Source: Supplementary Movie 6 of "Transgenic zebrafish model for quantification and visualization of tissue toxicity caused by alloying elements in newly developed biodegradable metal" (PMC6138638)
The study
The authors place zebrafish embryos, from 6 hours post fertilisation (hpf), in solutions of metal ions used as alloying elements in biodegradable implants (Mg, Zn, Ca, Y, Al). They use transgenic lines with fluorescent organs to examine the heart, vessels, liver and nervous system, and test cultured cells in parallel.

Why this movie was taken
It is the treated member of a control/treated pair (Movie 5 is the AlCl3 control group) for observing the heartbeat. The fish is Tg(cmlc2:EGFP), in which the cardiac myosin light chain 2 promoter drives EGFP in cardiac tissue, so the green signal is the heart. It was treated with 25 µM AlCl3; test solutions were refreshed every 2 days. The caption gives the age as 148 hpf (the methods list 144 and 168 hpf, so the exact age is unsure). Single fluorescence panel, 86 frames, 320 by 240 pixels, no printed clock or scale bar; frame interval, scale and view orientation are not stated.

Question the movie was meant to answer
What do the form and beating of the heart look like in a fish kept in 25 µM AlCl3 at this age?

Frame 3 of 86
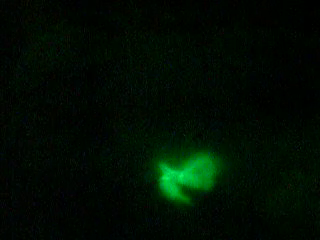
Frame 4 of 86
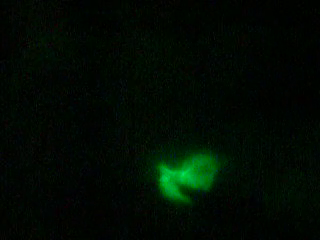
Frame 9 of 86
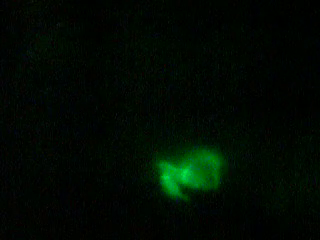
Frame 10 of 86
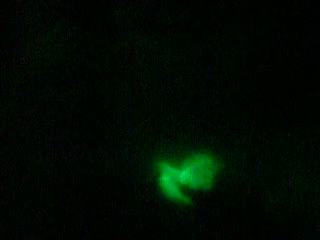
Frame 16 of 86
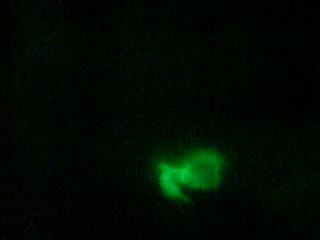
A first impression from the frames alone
Limb shape looks like a state chosen at each stroke and held until the next, in a three-beat grouping. Seen in frames and notes: the limb is wide through frames 4-8, 10-15, 32-36, 53-58, 75-79 and 83-86. It is long and narrow through 18-22, 25-30, 39-42, 46-51, 61-64 and 69-73. The change happens at the stroke, and the new shape then mostly persists through refilling. By beat the order is wide, wide, narrow, narrow, wide, narrow, narrow, wide, narrow, narrow, wide, wide, so beats 2, 5, 8 and 11 recur every third beat. The wide beats are also the large strokes of the broad chamber. Inference: the 'second rhythm of about 10 frames' in the summary may not be an independent rocking. A one-large, two-small grouping at about 7.1 frames per beat has a fundamental near 21 frames and a second harmonic near 10.7, and a rocking of about 10 frames should swing the limb noticeably within one refilling interval. A per-beat state points to filling or coupling that differs from beat to beat, as in incomplete atrioventricular transmission or a mechanical alternans-like pattern. The extra wide beats 1 and 12 break strict three-beat locking.

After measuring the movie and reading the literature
Second rhythm moves a treated fish's beating heart
In one aluminium-treated zebrafish larva both parts of the heart move at every beat, but a second, slower movement, close to two cycles per three beats, also shifts and reshapes the heart so that it looks alike about every third beat; what drives the slower movement is untested.

What drives the slow movement in this heart is untested: no jaw, gill or blood-flow view exists, and the clip holds twelve beats of one fish.

The first reader saw the limb wide on some beats and narrow on others, and proposed that each stroke sets a shape that is then held. The order is right in 12 of 12 beats. Strokes of the broad chamber are also larger on wide beats, 5.7-7.4 px against 2.3-4.1 px, without overlap in eleven scored beats.

Holding is only half true. On 6 of 6 narrow beats the limb shifts sideways by 1.4-1.95 px in mid-interval; on 0 of 6 wide beats does it do so. Area change follows mostly the heartbeat, about 7.15 frames, while displacement carries a rhythm near 10.5 frames. Against a freely running rhythm, width varies more between beats than chance and steps more at strokes, and simulation places the signals between 'held' and 'continuous'.

Is the slow rhythm independent of the beat? Over the whole clip, two free rhythms halve the error of a three-beat pattern. I first took that as decisive, but it is not. Without beats 1 and 12 the fitted ratio is 0.674 and the locked pattern fits almost as well, error ratio 1.09. The middle ten beats are close to three-beat locking; only the end beats break it. A loosely coupled outside movement and a three-beat state of the heart both remain possible. I favour the first, at about 60%, because the mid-interval shifts fall at different delays after the stroke.

Incomplete atrioventricular transmission is unlikely. Limb area is smallest one frame before 11 of 11 strokes by two measures, and the tip retracts before 11 of 11. Passive pulling cannot be excluded, and I could not name the chambers.

None of the five other movies shows the rhythm, although injected motion was detected in all five. With one fish per condition this does not tie it to aluminium.

Breathing is a candidate: scaled to the paper's heart rate the rhythm is about 105-108 per minute, within the range of older larvae. Against simple pushing, limb and chamber move out of phase, and tilt or real filling changes could each alter stroke size.

The paper reports slower hearts and no deformity, and plots beats per 15 s only; text, Figures 3-5 and supplement say nothing of a second rhythm. In goldfish fry, high aluminium reduced gill-cover movements. Minutes of bright-field film of jaw and heart would decide.

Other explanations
1. Three-beat mechanical state or alternans arising in the heart. For: 12 of 12 width order, no overlap of stroke size in 11 beats, near-lock in beats 2-11, the three shallowest of 11 limb contractions precede strokes 3, 6 and 9, the strokes after wide beats. Against: mid-interval shifts 6 of 6 narrow beats, at a different delay in the first and second narrow beat; beats 1 and 12. About 28%.
2. Incomplete atrioventricular transmission (3:2 block or dissociation). For: ratio close to 2:3. Against: limb contraction before 11 of 11 strokes in two area measures. Passive pulling of the limb by the chamber is not excluded; which part is atrium is unresolved. About 7%.
3. Outside movement that truly alters filling, not only the view. For: two-fold stroke difference. Against: one projection; tilt could do the same. Cannot tell; a variant of the best explanation.
4. Video artefact (aliasing, dropped frames). Against: no duplicates, 0 of 5 other movies show it. About 2%. The rest is unassigned.

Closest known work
PMC4839714 (opened), nearest: ventilation counted in 14-16 dpf larvae, 93.8/min normoxia, 145.3/min hypoxia. Same: rate range. Differs: older fish, no heart motion, no aluminium.
PMC3650235 (opened): gill-cover beats and heartbeats counted in goldfish fry in acid/Al water; gill-cover movements fewer at high Al, although its introduction says Al can raise ventilation. Differs: no heart displacement, other species, far higher doses.
PMC5944013 and PMC8533103 (word search only): larval heart-video methods; no passage on breathing motion of the heart found.
PMC10969970 (not opened; abstract): zebrafish with AV node dysfunction, which rival 2 would resemble.
Left as new: only the description of a near-2:3 second movement in this one clip.

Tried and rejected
Limb as ventricle at 2/3 of the atrial rate: attractive from width, dropped on 11 of 11 limb contractions. Claim that the rhythms are clearly unlocked (ratio 0.686-0.699): withdrawn, because it fails when beats 1 and 12 are left out. Half-clips 4-45 and 46-86 gave 0.698 and 0.709 but each includes an end beat. Naming the chambers: ambiguous. Background brightness as jaw signal: too dim. Slow sinusoid simply added to the beat: too little without the difference frequency.

